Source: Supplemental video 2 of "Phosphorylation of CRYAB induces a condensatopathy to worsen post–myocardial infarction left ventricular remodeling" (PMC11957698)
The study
The authors ask how phosphorylation of CRYAB at serine 59 affects the protein's behaviour in cells and in the heart. For the cell work they use optoDroplet constructs, in which a test protein is fused to mCherry and the light-sensitive plant protein Cry2.

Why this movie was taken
It is one of two control movies for the light-activation assay. The construct is probably the N-terminal part of FUS fused to mCherry-Cry2, but the paper cites Videos 1 and 2 together and no label in the frames excludes the other control, mCherry-Cry2 alone. Live HEK293A cells were filmed 24 h after transfection on a confocal microscope (40x oil, 37°C stage). Red is mCherry and shows where the fusion protein is; 488 nm light activates Cry2 and 561 nm light images mCherry. Single panel. The paper's time-lapses of this assay cover 300 s after light activation; no clock is printed and the frame interval is not given. Scale bar 20 µm.

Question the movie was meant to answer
Does the distribution of the red fusion protein in the cell change during light activation, and if so when, where and how?

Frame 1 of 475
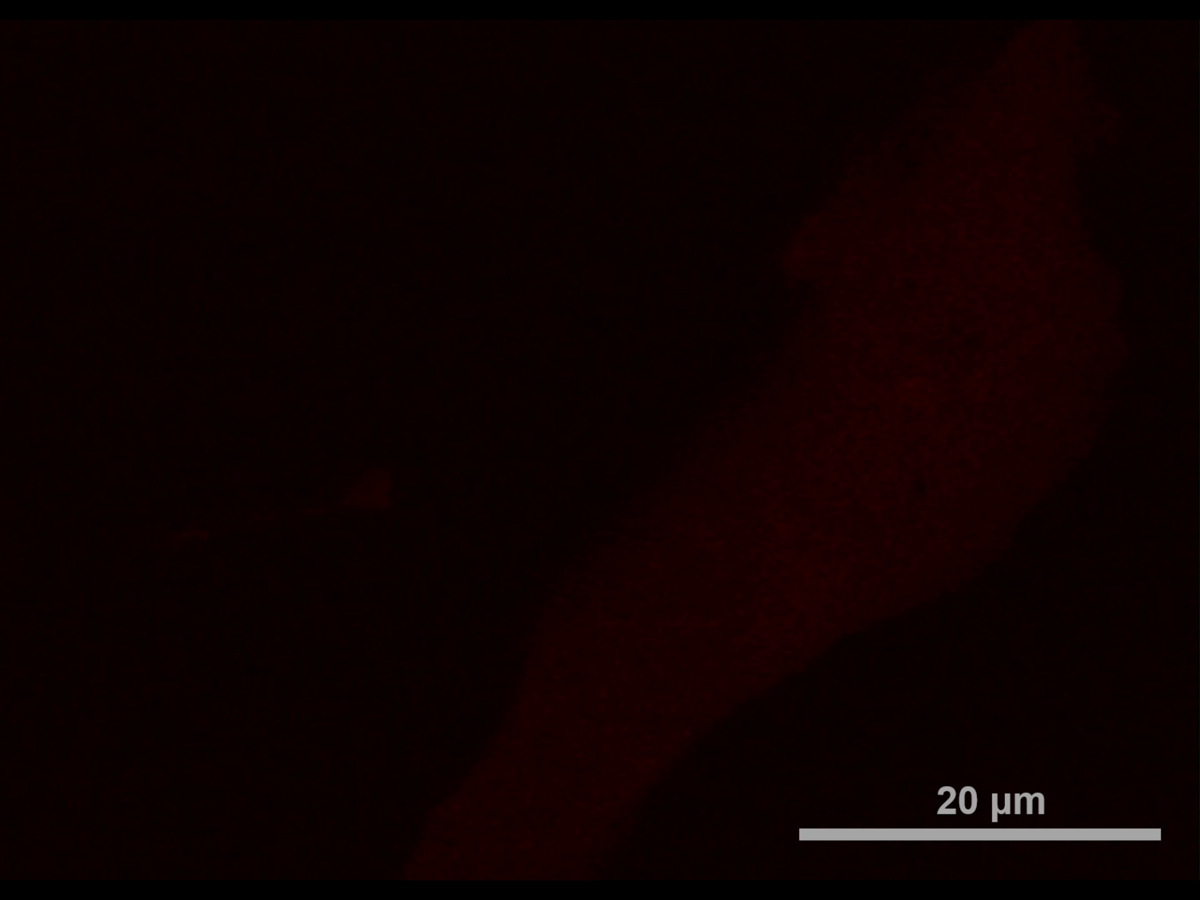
The system is a living HEK293A cell making a light-controlled fusion protein. Cry2, a plant photoreceptor, carries a flavin that absorbs blue light, and the excited protein self-associates into oligomers. mCherry reports where the fusion is. If the partner is the FUS N-terminus, it adds a disordered, tyrosine-rich chain that makes many weak contacts with its own kind. In other optoDroplet work, light-driven Cry2 oligomers raise the local concentration of such chains past a threshold and the protein condenses, whereas mCherry-Cry2 alone stays largely diffuse (PMC13604679). The experiment therefore asks whether 488 nm light is enough to move this construct from a dissolved to a condensed state, as a reference for CRYAB.

At the start the fusion is dispersed: mCherry fills the elongated cell with no bright puncta, as expected if most of the protein is soluble or in assemblies too small to resolve. One diffuse patch about 2 µm across in the broad middle is roughly 40% brighter than its surroundings, so some protein is probably already concentrated on or near a structure there. No nuclear outline or nucleolus-like dark areas stand out, so either the fusion enters the nucleus freely or this optical section misses it. A few small dark spots are probably vesicles or other organelles that exclude the protein. A faint sliver beside the cell probably belongs to another expressing cell. The dim signal cannot be read as low expression, because display brightness is not calibrated; that matters because condensation depends on concentration.

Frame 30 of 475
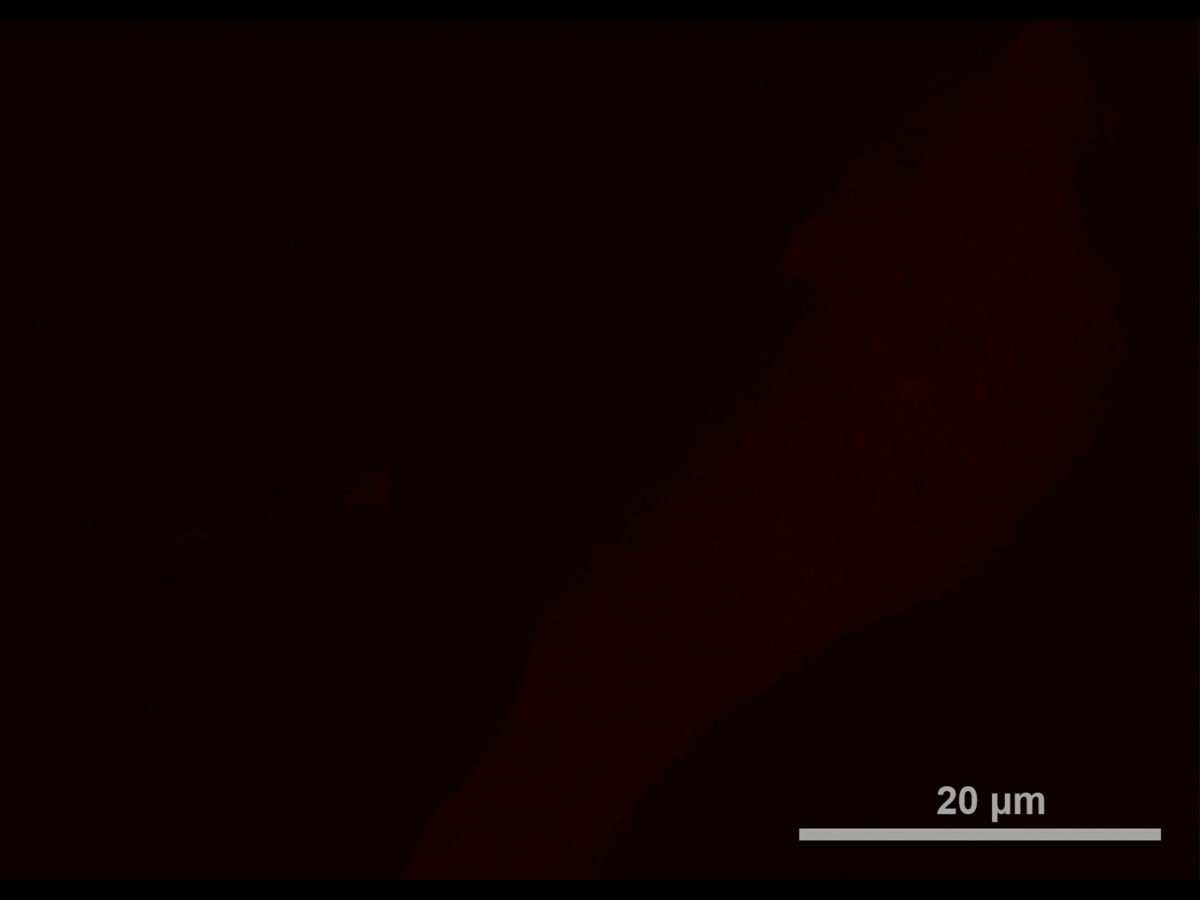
The fusion protein stays dispersed: no puncta appear anywhere in the cell, and the few dark, protein-excluding spots and the cell outline hold their places. Any Cry2 oligomers formed so far must therefore be too small, too few or too short-lived to resolve. The interval is weak evidence for stability, though, because the picture is unchanged until frame 29 and is replaced only then, so little new information arrives.

If the movie spans the assay's 300 s evenly, this interval is only about 20 s, and when the blue light came on is not marked. In other work, Cry2 photoactivates within seconds, but condensation also needs the activated protein to exceed a threshold concentration. This cell may be below it, early in a lag, or making Cry2 alone, and the frames cannot yet separate these. The mCherry signal drops by under a tenth in one step at frames 29–30, while the empty background rises at the same moment; that is a change in video encoding, so it says nothing about bleaching or protein loss.

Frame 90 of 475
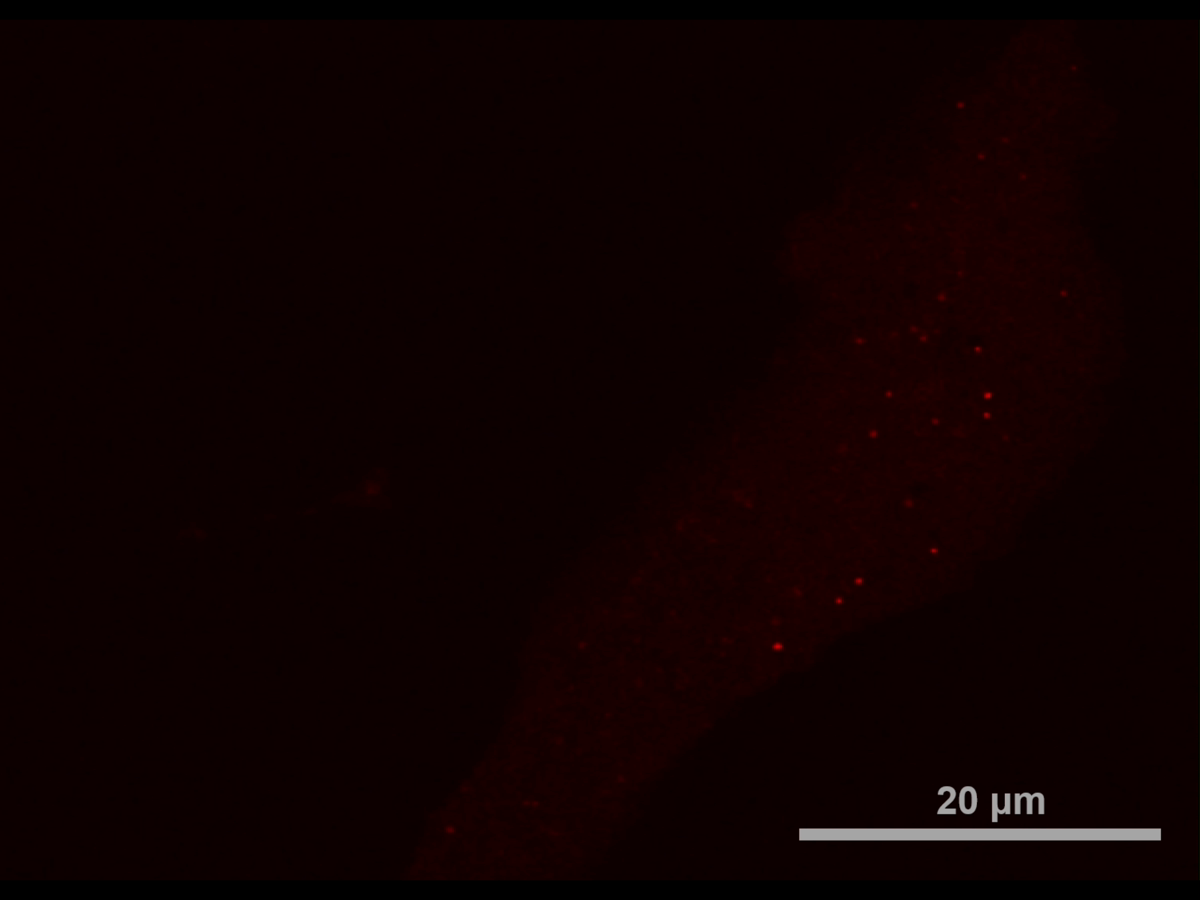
The fusion protein is now condensing: after a lag, small mCherry-rich puncta appear through much of the cell, so at least part of it has crossed the threshold for visible assembly. The lag reading in the last note was therefore right, and the below-threshold one is ruled out. Two faint spots show first, around frames 59–65, one near the cell's lower edge and one elsewhere in the lower half; about ten to twenty follow by frame 78, and by frame 90 there are roughly fifty. If 475 frames span 300 s, nearly all of these appear within about 15–20 s.

Many early puncta brighten almost in place, so they probably grow by capturing diffusing protein rather than by moving together; no fusion is evident. Most are near the resolution limit, so their true size and liquidity are unknown. Scattered nucleation after a delay fits activated Cry2 building multivalent oligomers until clusters become stable. It also points to the FUS construct: the companion control movie shows a cell with comparably bright diffuse mCherry that never forms puncta, as expected of Cry2 alone, although neither movie is labelled. A substantial dispersed pool remains, and without a visible nuclear boundary the puncta cannot be assigned to nucleus or cytoplasm.

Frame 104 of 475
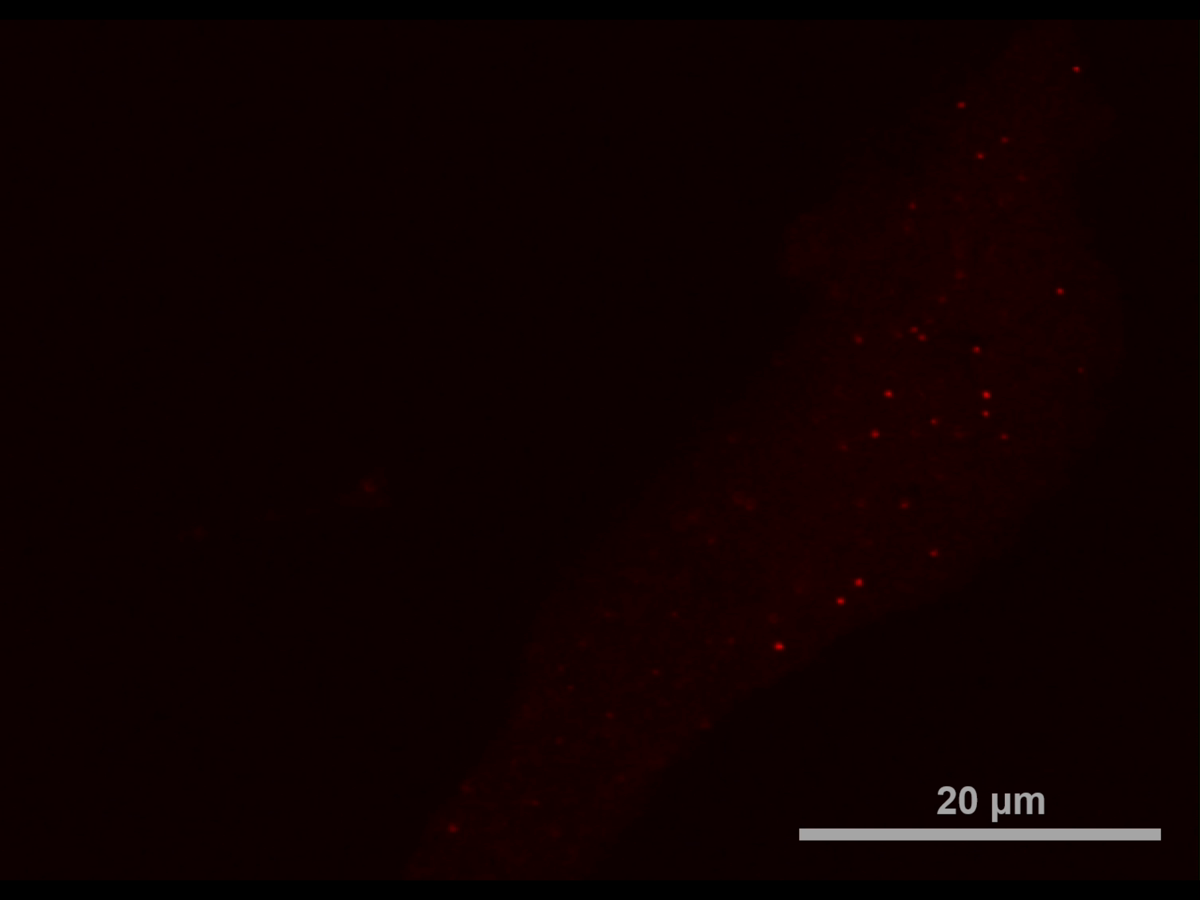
The fusion protein is now mostly adding to clusters it has already made: nearly all the earlier puncta persist, their summed signal rises by more than a third, several faint ones in the broad part of the cell and toward its upper tip brighten, and only a few new dim ones appear, mainly in the lower half. As they grow, the mCherry haze between them falls by about a tenth, across the whole cell, including areas with few puncta. That is the best sign so far that clusters draw on the dispersed pool, which diffusion would even out across the cell, though much of the protein is still dispersed. Nucleation has probably slowed for the moment because existing clusters capture activated protein before it can seed new ones. A few puncta dim, which could be dissolution or drift out of the optical section.

The puncta barely travel, most by a few tenths of a micrometre or less in what would be about 9 s. They are probably caged by crowded cytoplasm and cytoskeleton, or tethered. Neighbours about 1 µm apart, and even a closer pair, stay separate, so coalescence still contributes nothing visible. That does not show they are solid, since droplets must touch to fuse.

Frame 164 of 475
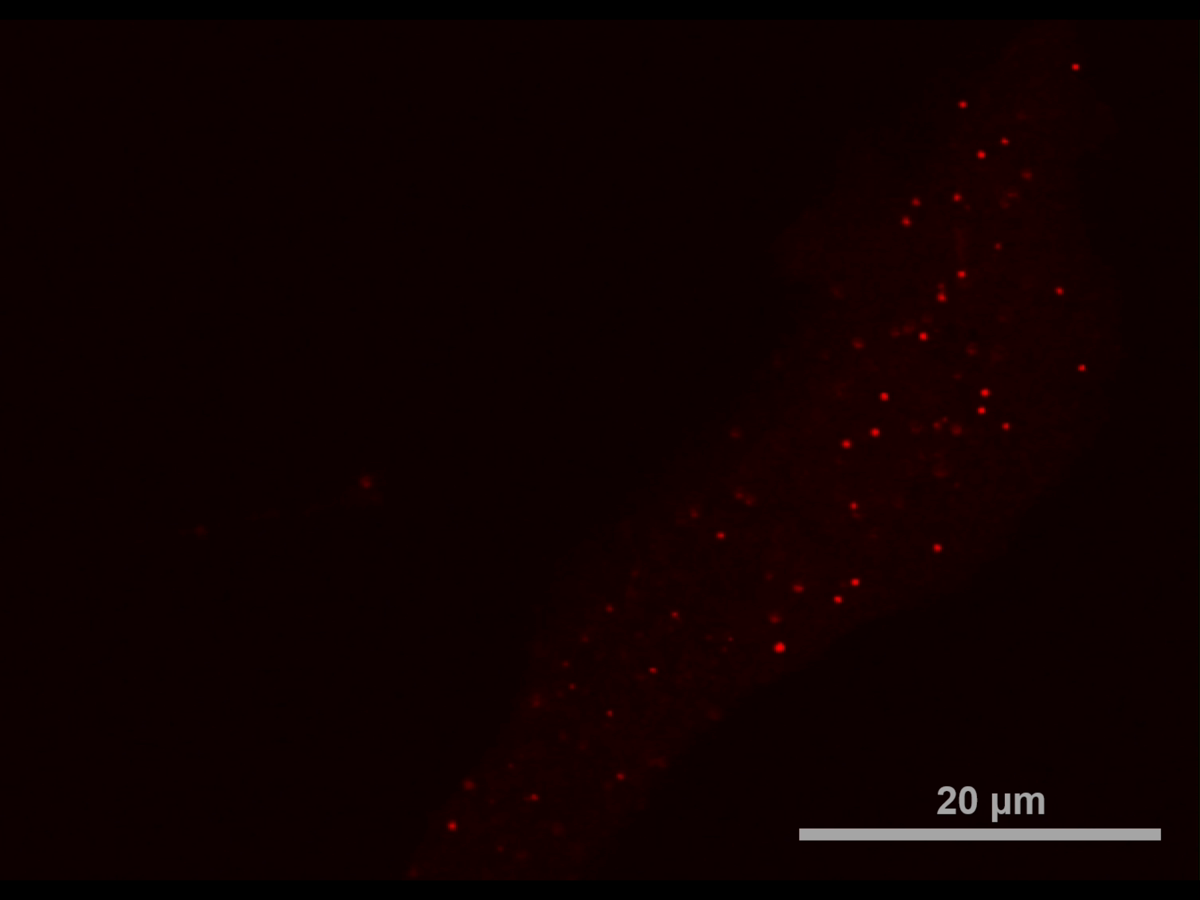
The fusion protein keeps collecting in clusters, by both growth and new appearance: over what would be about 38 s, spots barely above background at the upper tip, in the broad middle and in the lower half brighten into distinct puncta, and the summed cluster signal nearly triples. The largest, at the lower edge, grows almost in place. Recruitment probably continues because 488 nm light keeps Cry2 activated and each cluster offers many binding sites. The mCherry haze shows no further clear fall, so protein is probably also arriving from above and below the optical section, or clusters are drifting into it; nor is there the steady dimming that strong bleaching would cause.

Distinct puncta roughly double in number, so nucleation resumes after its brief pause; some may be seeds that were too small to see.

Several puncta instead blur and dim, probably by drifting out of focus, though dissolution is possible. In the closest pair, the partners move from about 0.6 to 1 µm apart; one blurs but stays faintly visible while the other brightens, so they separate rather than fuse. Two pairs about 1–1.5 µm apart also remain separate, so capture of diffusing protein still best explains the growth.

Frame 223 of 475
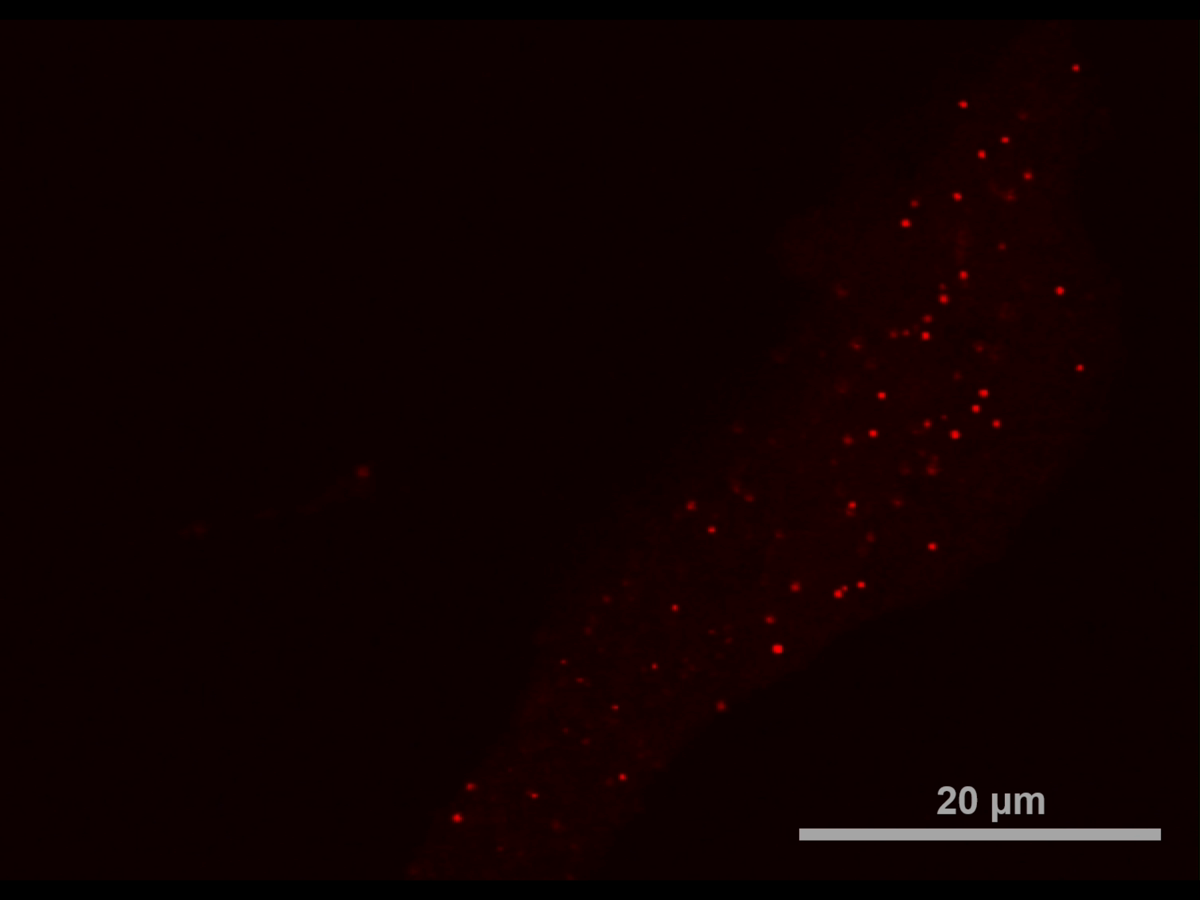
The fusion protein is still moving into clusters, but more slowly: over what would be about 37 s, the summed cluster signal rises by roughly a quarter, against a near tripling in the previous interval, and a few more puncta become distinct. Most existing puncta persist and brighten modestly, notably one in the broad middle, one near the upper tip and one at the lower edge; the very brightest approach the display ceiling, so their growth is underestimated. Continued capture of activated protein could explain this, but drift into focus could contribute, especially as others blur and dim. The haze between puncta changes little, so the pool may be topped up from outside the optical section, though intensity alone cannot show that.

In the lower half, several neighbouring puncta shift up to about 0.5 µm in a similar direction, so the cytoplasm around them is probably moving and carrying them. Two puncta near the lower edge draw slightly closer, then separate, with a small spot now visible between them. No clear fusion occurs, so droplet liquidity remains untested. The neighbouring sliver also holds distinct puncta, so clustering is not confined to this cell.

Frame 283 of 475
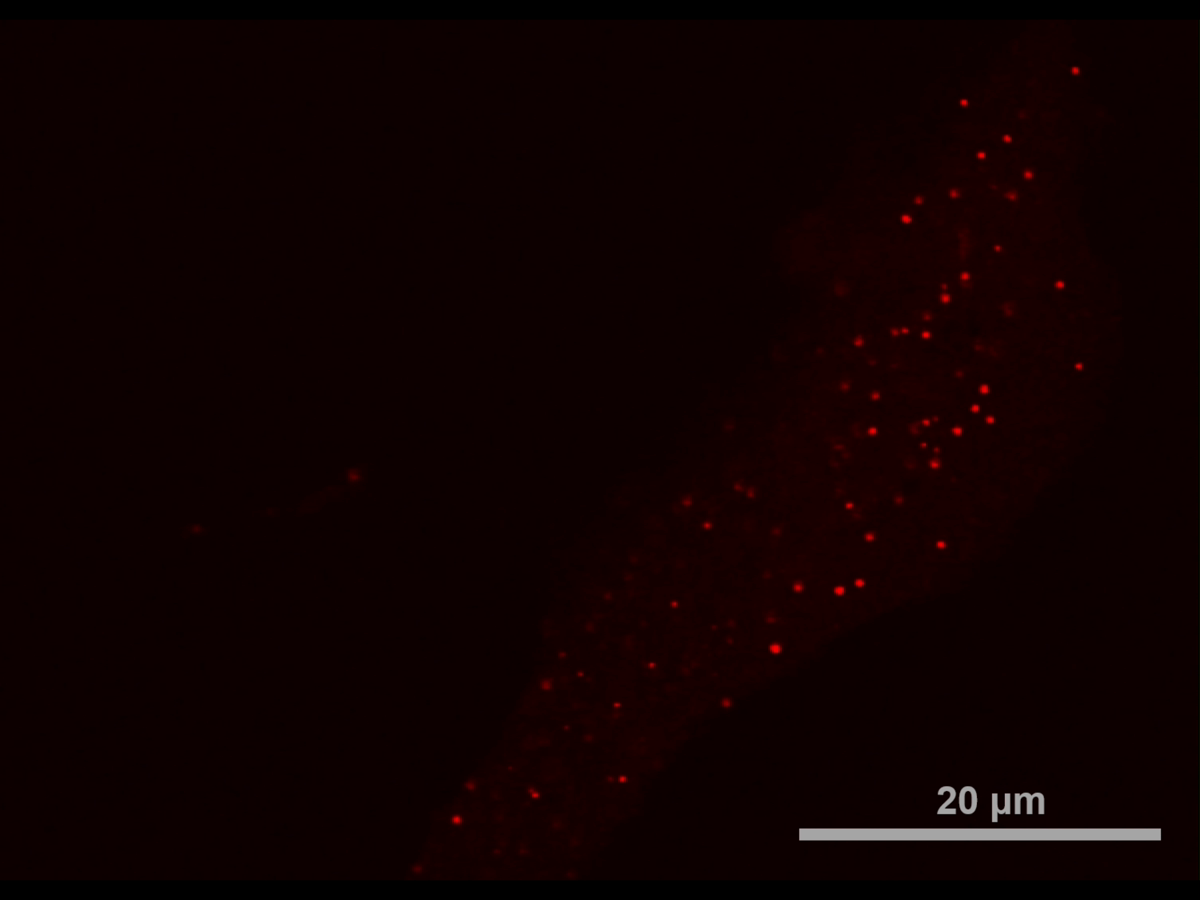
The clusters keep gaining slowly, by about a tenth in summed signal, and the first convincing candidate for coalescence now appears. Near the lower edge, the small punctum between two bright ones closes a gap of about 0.5 µm to one neighbour. The pair has lost its gap by about frame 236, looks elongated until about frame 256, then becomes compact by frame 263. The joined spot carries about the combined signal of both partners, roughly half as much again as the larger one had alone, while the other neighbour stays separate. If this is fusion, the cluster surfaces merge and round up within roughly 20 s, as small viscous droplets would. At this size, firm sticking together could look the same, so one event does not establish liquidity. In the lower half, a fainter punctum also closes onto a brighter neighbour, but no clear rounding follows.

Elsewhere, exchange with the dispersed pool still looks slow: most bright puncta keep their intensity and the haze barely changes. Several faint spots in the broad middle sharpen, and a blurred one appears in the lower half around frame 273, while others dim. This mixture fits movement through the optical section at least as well as new growth or dissolution.

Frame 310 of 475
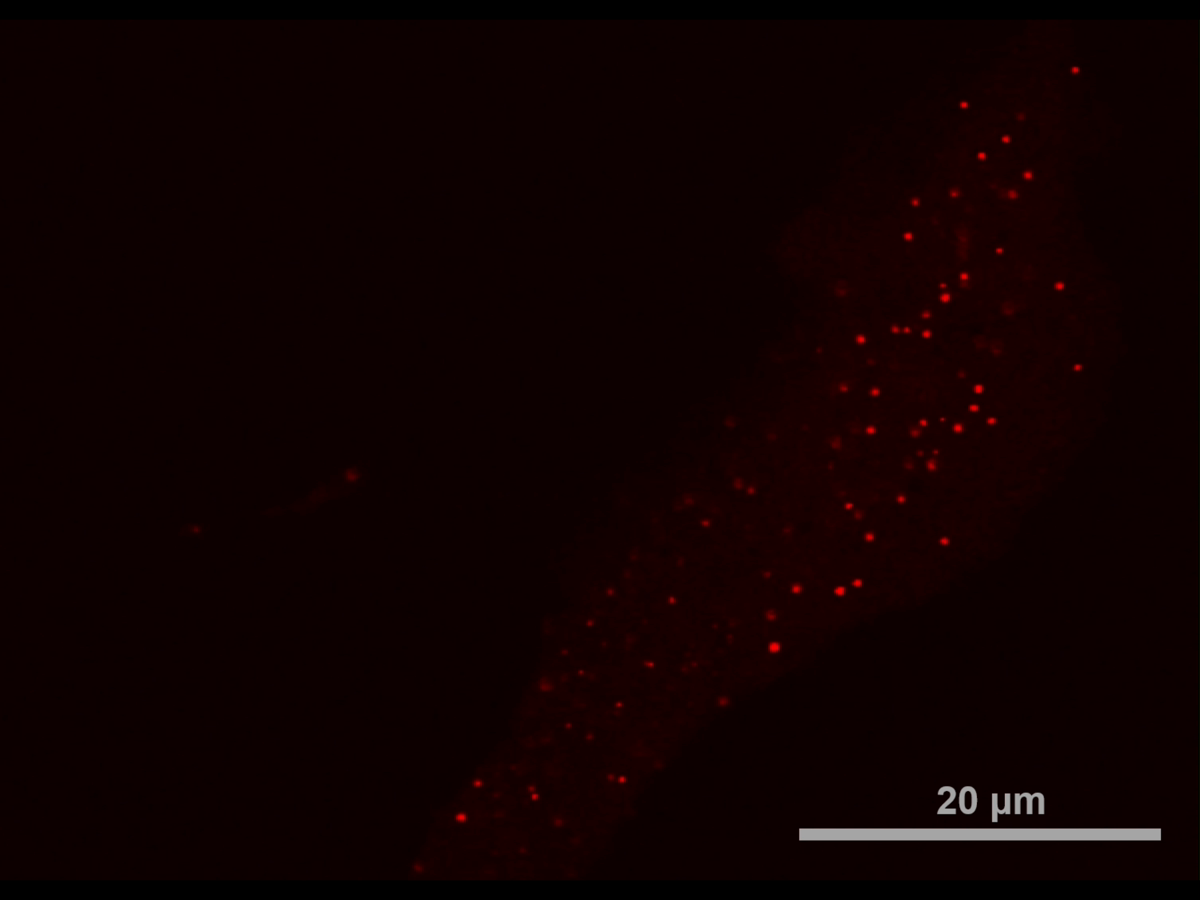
The clusters as a population show at most slight further gain, about as large as the image-to-image variation, and most of the change is local movement. Over what would be about 17 s, a bright punctum near the upper left edge of the cell moves almost 1 µm away from its neighbour. About half of that shift comes in a few seconds. Most other puncta move a few tenths of a micrometre or less, so whole-cell flow is unlikely. This one was probably released from a crowded pocket or pushed by a passing organelle.

One punctum in the broad middle dims, then brightens again by frame 310, as expected if it left and re-entered the optical section. Others brighten or fade in one direction only, including two that brighten at the bottom end, so local growth or loss remains possible.

The joined spot at the lower edge stays single and compact, which supports lasting attachment but does not prove liquid fusion. Meanwhile, a pair only about 0.6 µm apart stays separate, so restricted contact probably still limits coalescence.

